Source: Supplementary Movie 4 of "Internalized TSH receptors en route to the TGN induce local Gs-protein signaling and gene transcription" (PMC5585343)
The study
The authors use live imaging of primary mouse thyroid cells in culture to follow the hormone TSH bound to its own receptor after stimulation, and to ask whether and where inside the cell the receptor activates Gs-protein.

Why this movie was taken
It is a close-up of a small region of one cell, 95 by 95 pixels, single panel. The cell was transfected with Nb37-YFP (orange), a nanobody biosensor that recognises the guanine nucleotide-free state of the Gs alpha subunit; it is cytosolic at rest and moves to membranes where Gs is being activated. Receptors and Gs are the cell's own. The cell was given fluorescent TSH (TSH-594, magenta) for 10 min and then washed; the magenta marks TSH/receptor complexes. Imaging is by HILO (inclined light-sheet-like) illumination at 37 °C. The diffuse cytosolic Nb37 signal was suppressed by image filtering. Frames are 5 s apart, 60 frames, about 5 min in all; scale and exact start time are not given.

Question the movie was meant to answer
How do the TSH and Nb37 signals behave over time relative to each other, in position and brightness?

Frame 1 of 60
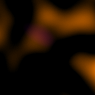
Thyroid cells read TSH through a receptor that works mainly through Gs: the hormone-bound receptor prises GDP from Gs alpha, GTP enters, and the freed subunit drives adenylyl cyclase to make cAMP, which promotes hormone synthesis and growth. Bound receptors are also internalised, and earlier work in thyroid follicles indicated that cAMP signalling can persist after uptake. The experiment asks whether internalised receptors meet and activate the cell's own Gs, and on which membrane. TSH-594 reports where the hormone, presumably still receptor-bound, has travelled; Nb37 reports the brief nucleotide-free step of Gs activation, so its local recruitment alongside TSH would be the telling sign.

After the 10 min pulse and wash, this region holds one faint patch of TSH, probably a carrier or endosome containing hormone/receptor complexes. It lies against a weak part of the Nb37 pattern and only partly overlaps it, while the strongest Nb37 signal sits elsewhere, without detectable TSH. So there is no clear sign yet of Gs activation concentrated at this hormone-bearing compartment. The Nb37 elsewhere could mark Gs activated by receptors with too little labelled hormone to see, or cytosolic sensor that survived filtering. At this blur, overlap shows proximity, not a shared membrane.

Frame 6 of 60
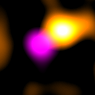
A compartment rich in TSH has appeared in this region, and Nb37 has concentrated right beside it, the first sign here that Gs may be activated near internalised hormone. The hormone starts to rise first. TSH stays weak and shifting for 15 s, then by 20 s it roughly doubles and elongates while Nb37 is still no stronger than before. Within the next 5 s step TSH and Nb37 both become intense, touching but with separate peaks. With free hormone washed away, the TSH jump probably reflects a loaded carrier arriving or entering the illuminated layer, or small carriers merging. Nb37 could be captured this quickly from the cytosol by nucleotide-free Gs on an adjoining membrane, or could have arrived already bound. Other Nb37 patches stay dim, arguing against a general brightness change.

The offset suggests neighbouring membranes or domains, though motion between channel exposures could also produce it. The earlier Nb37 patches reshuffle every frame, so they look more like residual cytosolic sensor than stable Gs activation sites.

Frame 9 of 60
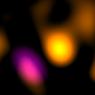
The hormone-bearing compartment and the Nb37-rich spot part company, so their contact lasted only a frame or so and neither looks firmly tethered to the other. A gap opens within 5 s, chiefly because the Nb37 spot shifts away. TSH stays strong at first, then dims over the next two frames as its compartment drifts off and elongates. Rapid hormone loss is unlikely; the carrier is more probably tilting, spreading or leaving the illuminated layer.

The Nb37 spot also fades, then partly recovers as it moves back alongside TSH without touching it. Having outlasted the shifting background patches, it could be sensor held on a mobile membrane, although an unrelated cytosolic accumulation remains possible. Nucleotide-free Gs is normally short-lived, so continued signal would require repeated activation or stabilisation by bound Nb37. The faint Nb37 now overlying TSH is no stronger than background, so Gs activation on the hormone's own membrane remains unproven.

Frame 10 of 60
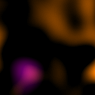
The Nb37-rich spot is lost within one 5 s step, while the hormone-bearing compartment beside it persists, so the two signals do not end together. The spot had lasted about 15 s. If it marked Gs activation, GTP binding could have ended the nucleotide-free state and released Nb37 to disperse in the cytosol well within 5 s. The membrane could equally have left the illuminated layer, or moved to the edge of the region, where an existing Nb37 patch brightens. Bleaching is unlikely, because the other Nb37 patches remain.

TSH dims further and its compartment rounds up with little displacement, which fits a carrier turning or sinking in the layer better than abrupt hormone loss. Weak Nb37 still overlaps its side, no stronger than the shifting background. The Nb37 accumulation therefore looks like a transient episode, and whether this TSH compartment caused it stays open; a repeat beside TSH would strengthen the link.

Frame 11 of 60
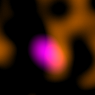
A strongly hormone-bearing compartment is back in this region, but Gs activation has not visibly risen with it yet. Within 5 s the weak TSH patch is replaced by an elongated one about twice as bright, more than a quarter of the region's width away, while Nb37 over it is no stronger than background patches have been since the start. If it is the same carrier, it has moved quickly, probably along microtubules, and come back into the illuminated layer, which would support the view that its earlier dimming was not hormone loss. A second, newly arriving carrier fits equally well.

Nb37 overlaps about two-fifths of this compartment, along one flank, which would be expected if receptors were beginning to activate Gs on this membrane or on one pressed against it. But the overlap arises because an adjoining Nb37 strand has reshaped and now reaches the carrier, and Nb37 was as bright away from TSH a frame ago. Chance overlap therefore remains a sufficient explanation, and whether Nb37 concentrates at this compartment and travels with it will be the better test.

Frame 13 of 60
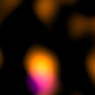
Nb37 builds up strongly beside the hormone-bearing compartment for a second time, which makes repeated Gs activation near internalised TSH more likely than a single chance encounter. Hormone again came first: TSH had been bright for 10 s while Nb37 stayed at background level. In the first 5 s the TSH carrier stayed nearly in place and overlapped the end of the Nb37 strand, but that strand was as strong well away from TSH. In the next 5 s the carrier moved to the edge of the region, the strand broke up, and one intense Nb37 spot formed against the carrier's trailing side while Nb37 elsewhere stayed weak.

The order suits receptors reaching a membrane and then engaging Gs there, with nucleotide-free Gs capturing sensor on or next to the moving compartment. The Nb37 peak is again offset from TSH, probably marking a separate domain or an adjoining membrane that the receptors contact. Channel delay during this fast movement could exaggerate the offset. TSH looks dimmer, but part of its compartment now lies outside the region, so hormone loss cannot be inferred.

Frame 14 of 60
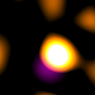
Nb37 surges to its strongest level yet beside the hormone-bearing compartment, as expected if Gs activation there is intensifying. Within 5 s the Nb37 spot goes from bright to saturating, while other Nb37 patches brighten only modestly, so sensor has probably been captured locally from the cytosol. A sensor-loaded membrane moving more fully into the illuminated layer could look similar.

The TSH carrier has moved back in from the edge of the region, and the Nb37 spot has shifted in broadly the same direction. This first clear move made together strengthens the case that the two are physically linked, although their peaks remain offset.

TSH has faded steadily over the 15 s in which Nb37 rose, and its weakest level so far in this episode comes with the Nb37 surge. Its compartment now lies within the region and its peak lies outside the saturated Nb37 core, so neither cropping nor masking readily explains the dimming; depth still could. Nb37 therefore does not simply follow hormone amount. That is plausible because one receptor can activate many Gs molecules, perhaps on a Gs-rich membrane it has just reached.

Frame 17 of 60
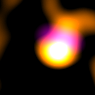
Nb37 now stays concentrated where internalised TSH lies, giving the longest association so far: about 20 s since the spot formed, longer than the earlier contact. TSH moves over the Nb37 spot within 5 s, brightens strongly in the next 5 s as an elongated compartment, then lies across the opposite side from where it started. The Nb37 spot hardly moves meanwhile; its bright core shrinks by about half as TSH arrives, then more than doubles with the TSH surge.

This fits a mobile hormone carrier docking on, or sliding around, a more stationary membrane where Gs is repeatedly activated, possibly a larger endosome or part of the trans-Golgi; neither is labelled here. Because the offset has reversed, a fixed misalignment between channels cannot explain it, though two compartments passing at different depths could.

The two brightnesses keep falling out of step: Nb37 dips while TSH nearly doubles, both are strong together midway, and in the last 5 s the Nb37 core shrinks by over a third while TSH stays intense. Sensor capture may lag or fluctuate relative to hormone arrival, or the two membranes may lie at slightly different depths.

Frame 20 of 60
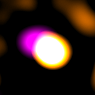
Nb37 stays recruited beside internalised TSH, about 35 s after the spot formed, and ends as its broadest saturated accumulation so far. The spot first flattens and weakens as TSH brightens, then regains its strength as TSH dims, and finally both are strong. The adjoining Nb37 strand breaks away while the spot grows, and the remaining patches stay dim, which favours sensor captured locally by repeated Gs activation over a general rise in cytosolic Nb37. A change in depth could also account for some of the apparent growth.

The TSH carrier keeps to one side of the spot for 10 s, then swings around to another flank within 5 s without losing contact, while Nb37 shifts less in the same general direction. This looks like a mobile carrier tethered to, or a subdomain of, a larger and slower Gs-active membrane. TSH recovers within 5 s of its dip, so that dip was probably a change in orientation or depth, or partial cover by the growing Nb37 core, rather than hormone loss.

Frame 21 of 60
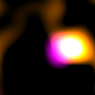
The hormone-bearing compartment and the Nb37-rich membrane now travel together: within 5 s both move about a fifth of the region's width in broadly the same direction and stay in contact. This is their largest shared displacement so far and strengthens the case for a physical link, with sensor held at a membrane moving with internalised TSH, probably along microtubules. A shift of the whole cell could mimic this, and the unstable background Nb37 patches cannot rule it out.

The partners also turn slightly relative to each other and overlap more, yet their peaks remain offset, as expected for neighbouring domains or attached compartments. Because the Nb37 site moves almost as far as TSH, I should soften my description of it as a slower membrane.

The saturated core shrinks, but Nb37 remains intense about 40 s after the spot formed, consistent with continuing Gs activation. A background strand now merges with it, so its wider fringe is not clear evidence of extra recruitment.

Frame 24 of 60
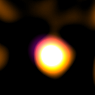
Nb37 remains held at the hormone-bearing compartment, about 55 s after the spot formed, and now lies much more nearly over TSH. The Nb37 accumulation broadens strongly within 5 s while TSH keeps to one flank. In the last 5 s the Nb37 spot moves about a fifth of the region's width toward the TSH side, with TSH shifting less, so their offset roughly halves and TSH shows around more of the Nb37 margin. This suits Gs activation on the hormone's own endosome, or on one pressed against or fusing with it. Stacking in depth could look alike.

Sensor this persistent implies repeated Gs activation, or nucleotide-free Gs stabilised by Nb37. The visible TSH rim dims, but the saturated core hides any TSH beneath it, so hormone loss cannot be inferred. A bright Nb37 extension appears for one frame and largely disappears, perhaps a short-lived tubule or a cytosolic strand passing by; the compact spot outlasts it.

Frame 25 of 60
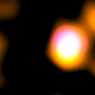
The hormone-bearing compartment and its Nb37-rich membrane make a second large move together, about a fifth of the region's width within 5 s, and keep most of their overlap. Two unrelated compartments stacked in depth would be unlikely to travel this way repeatedly, so Gs activation on the hormone's own endosome, or on a membrane attached to it, becomes more likely. The Nb37 patches on the side they leave do not follow them inward, which argues weakly against a shift of the whole cell.

TSH brightens strongly during the move, again suggesting that its dimming reflected orientation, depth or masking rather than hormone loss. Nb37 remains intense about 60 s after the spot formed. Its brightest core shrinks, but one frame cannot show that activation is declining. The peaks stay slightly offset, with TSH now turned more toward the leading side, as expected for neighbouring domains. A brighter Nb37 strand merges with the spot's fringe, so that fringe is not clear evidence of new recruitment.

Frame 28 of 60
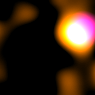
Nb37 stays with the hormone-bearing compartment for about 75 s after the spot formed, and the two now move back and forth as a unit. They shift toward the region's edge, return inward, then go out again, each move taking about 5 s. Keeping contact through two reversals strengthens the case for Gs activation on the hormone's endosome or on a membrane attached to it. The reversals suit opposing motors on microtubules, or a compartment jostling on a tether, better than a sustained directed run.

The shared bright core expands strongly within the first 5 s, stays large, then shrinks. Its rebound shows that the shrinkage a frame earlier was not a lasting fall in Gs activation, and the new shrinkage deserves the same caution. New sensor capture could explain the surge, but so could closer stacking or better focus.

TSH swings around to the outer flank and stays bright there at the end, while Nb37 lies more toward the inner side. The two domains therefore still reorient without coming apart.

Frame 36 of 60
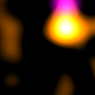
Nb37 is still concentrated beside internalised TSH about 115 s after the spot formed, so Gs is probably being activated there repeatedly. The bright core shrinks and regrows without lasting decline, while the background Nb37 patches stay dimmer and keep reshaping.

The hormone and Gs-active domains nonetheless reorient a great deal. Within the first 5 s the TSH peak pulls outward until the two only abut. Nb37 then jumps away from the region's corner with TSH on its inner side, swings back toward the corner in the next 5 s, and TSH fades to less than half its earlier level while Nb37 stays intense. One 5 s step later TSH is strong again, but at the region's edge on the opposite flank, about a quarter of the region's width from the faint lobe. The signals overlap again, and in the last 5 s Nb37 moves inward as TSH stretches out of the region.

The wide but reversible separation weakens my suggestion at frame 24 that they were merging. It fits attached compartments, or an endosome with distinct domains. The sudden bright TSH at the edge could be the same hormone domain refocused on another side, but a freshly loaded carrier arriving from outside the region explains the jump in both place and brightness at least as well. Recovery of TSH here is therefore not proof that the first compartment kept its hormone.

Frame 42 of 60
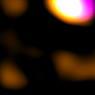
Nb37 surges again beside internalised TSH about 145 s after the spot formed, after its weakest stretch in this interval, and the hormone is in place before it. The Nb37 core falls by more than half in the first 5 s, then starts to recover while TSH swings around the spot and rounds up into a compact, intense body that only abuts it. Within 10 s of TSH becoming compact Nb37 is saturating, and its core is broader still 5 s later. Background Nb37 patches do not brighten with it, so local sensor capture is favoured over a general change, though refocusing remains possible.

TSH is strong both while Nb37 is low and as it surges, so Nb37 does not simply track hormone amount; the order instead suits a hormone-loaded carrier reaching the Gs-bearing membrane and then raising Gs activation there. In the frame after the surge, a separate faint TSH body lies on the opposite margin of the Nb37 core from the bright one. It may be hormone that was already resident, with the bright body a newer arrival, or one hormone membrane extending over or under the core. Both signals then move outward together and are partly cut off by the region's edge, so their final sizes cannot be compared.

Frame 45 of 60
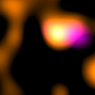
The Gs-active membrane stays linked to the hormone-bearing compartment about 160 s after the Nb37 spot formed, even though the pair is briefly pulled out of shape. The strong core seen after the surge shrinks within 5 s, with TSH still bright at the region's edge. In the next 5 s Nb37 forms two bright lobes joined by a bridge: an outer one with clear TSH, and an inner one with little visible TSH. TSH then moves inward by about a third of the region's width, the outer lobe is gone from the edge, and one Nb37 peak remains with TSH on its flank and faintly around its opposite margin.

Nb37 leading and TSH following suggests a stretched endosome or tethered membranes pulled along microtubules; a second Gs-active compartment passing through is also possible. Both signals end dimmer. Several background Nb37 patches have brightened meanwhile, so the spot stands out less, but one frame cannot show that Gs activation is declining.

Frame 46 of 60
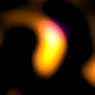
The Gs-active membrane stretches to between one and a half and two times its length within 5 s, about 165 s after the Nb37 spot formed, and its intense Nb37 now reaches well beyond the visible hormone. TSH moves inward and overlaps one half of this elongated body, with only a faint fringe outside it, while the other half extends into space that held no Nb37 a frame ago. The two-lobed body two frames ago was about as long, so stretching is recurring rather than new.

This suits a tubule drawn out of an endosome, or a hormone carrier attached to a longer membrane such as part of the trans-Golgi, where receptors could activate Gs already present. A second Nb37-bearing membrane joining is also possible; smearing by motion is less likely because the signal became stronger rather than diluted.

The larger bright core shows that the dimming at frame 45 was not a lasting fall in Gs activation. Most background Nb37 patches fade or stay level, favouring local recruitment or refocusing over a general rise. TSH is weaker by about a third, and Nb37 is not saturating over it, so the dimming is real in this frame, whether from depth or from hormone leaving; Nb37 rises regardless.

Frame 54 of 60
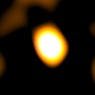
Gs activation now seems to settle into its steadiest strong phase, with Nb37 held in one compact, saturated spot until about 205 s after it first formed. The stretched body recoils within 5 s while TSH swings to the opposite flank, so the extension was short-lived, as a retracting tubule would be. The Nb37 core then broadens for about 25 s and stays large. Background patches remain dim, favouring sustained local capture of sensor by repeatedly activated Gs, although better focus could contribute.

The pair also drifts less than before, perhaps because it has docked. TSH holds as a clear shoulder on the Nb37 spot for about 10 s, then fades over the next 15 s to a faint tint at one margin as its centre moves onto the spot. The saturated core hides part of it, but a hormone body as bright as the earlier shoulder would still show around the rim, so TSH has probably dropped by about half as well. Hormone membrane may have been drawn onto or merged with the Gs-active compartment and spread out or dispersed, reviving the possibility I weakened at frame 36; departure of part of the carrier or a depth change would look similar. Either way, Nb37 grows and persists while TSH falls, so Gs activation here outlasts the bright hormone signal.

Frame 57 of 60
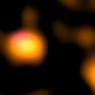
Nb37 at the hormone-bearing compartment falls from its strong plateau about 220 s after the spot formed, so the steadiest phase was short-lived. The saturated core shrinks within 5 s and stays reduced for another 5 s with the compartment nearly in place, then disappears in the next 5 s as it moves about a fifth of the region's width. Less Gs in the nucleotide-free state would release Nb37, but fast motion or a depth change could also dim it, and earlier falls recovered.

TSH shows on one flank and swings to another during the move, so some hormone is still there. With Nb37 no longer saturating over it, however, TSH is fully exposed and reaches less than half the brightness it had before the plateau. Its fading at frame 54 therefore was not only masking: hormone signal had dropped, through depth, dispersal or departure of part of the carrier, while Nb37 stayed high.

At the opposite edge, Nb37 brightens beside faint TSH, possibly a second Gs-active, hormone-bearing compartment entering. Its appearance as the first moves away from that edge also allows a shift of the whole cell.

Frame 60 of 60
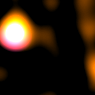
Gs activation at the hormone-bearing compartment shows no lasting decline by the end, with Nb37 and TSH again intense and largely overlapping about 235 s after the Nb37 spot formed. The fall I described at frame 57 was therefore temporary. Both signals surge within 5 s as the pair moves to the region's edge, drop sharply in the next 5 s while partly cut off there, then rebound as it returns inward. Such rapid, parallel swings suit depth changes and cropping better than Gs switching off and on, although repeated sensor capture may contribute. The return of strong TSH means its earlier dimming was either a depth effect or has been made good by more hormone arriving.

TSH swings between flanks but never leaves Nb37, so the two still behave as attached membranes or domains of one endosome. At the opposite edge, Nb37 persists without moving inward as the pair moves out, arguing against a whole-cell shift; its faint TSH is lost, leaving a second hormone-bearing compartment unproven.

Overall, the movie supports prolonged Gs activation at or beside internalised TSH. Nb37 concentrates after bright TSH comes alongside, moves with it, and can stay high when TSH dims, rather than following hormone brightness frame by frame.

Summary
TSH-bound receptors empty Gs alpha of GDP; GTP then enters and Gs drives cAMP production. Nb37 binds the brief nucleotide-free state, so its local capture reports where Gs is being activated. At the start of the movie, minutes after hormone washout, this region held only a faint TSH compartment without clear Nb37 enrichment. TSH began to brighten at 20 s, and at 25 s an intense Nb37 spot appeared beside strong TSH, then separated and vanished by 45 s. Bright TSH returned at 50 s with Nb37 still at background; a lasting Nb37 spot formed against it at 60 s and saturated at 65 s. From then until 295 s the two stayed together, moving in shared steps, swinging around each other and repeatedly stretching (215–225 s). TSH faded around 150–155 s, then strong TSH appeared at the region's edge, possibly a new carrier, and Nb37 surged at 195–200 s. Nb37 held its steadiest strong phase until about 265 s while TSH dimmed. Internalised receptors therefore probably kept activating Gs on their own endosome or an attached membrane. Trans-Golgi is a reasonable candidate, since Gs in thyroid cells lies largely on Golgi membranes (PMC2718703), but no organelle was labelled.

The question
The movie answers this in part. In position, after an early transient contact (frames 6–10), Nb37 concentrates beside TSH from frame 13 and travels with it to frame 60, especially in frames 20–21 and 24–28. Their peaks usually stay offset, so a shared membrane is not proven. In brightness, TSH tends to come first and Nb37 rises beside it: one frame ahead at frames 5–6, 10–15 s ahead at frames 11–14, and about 10 s ahead at frames 38–40. This agrees with the authors' own description of the movie, in which newly arriving TSH vesicles enhance Nb37 in two consecutive events; they do not say which frames, and a single carrier refocusing cannot be excluded. Frame by frame the brightnesses match poorly. Nb37 is low while TSH is intense at frames 37–38, and Nb37 grows from frame 49 to 52 while TSH falls, a fall that masking by the Nb37 core cannot fully explain. Depth, saturation and cropping limit exact comparison. Without a control, receptor dependence is inferred.

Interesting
First, TSH and Nb37 peaks stay distinct yet swap sides, which could mean that receptors and active Gs occupy separate domains or tethered membranes. The authors' companion movie of TSH with Gs itself shows a similar pair of lobes that swing around each other. I am moderately sure of the offset, less of its cause. Simultaneous two-colour, higher-resolution 3D imaging with endosome and trans-Golgi markers would test this.

Second, the first contact lasted briefly and the second persisted, and Nb37 followed bright TSH by up to 15 s. A carrier may need to dock with a Gs-rich membrane before activation is sustained. My confidence is low, from one region. Many tracked encounters, with labelled Gs and blocked retrograde transport, would show whether docking precedes Nb37 capture.

Third, Nb37 outlasted bright TSH in its steadiest phase and fell and recovered over seconds to tens of seconds, possibly reflecting activation that continues after delivery and comes in bursts. My confidence is low, because depth changes look similar and Nb37 may itself stabilise nucleotide-free Gs. Fast volumetric imaging with a membrane reference, low Nb37 expression and a receptor inhibitor would separate these explanations.

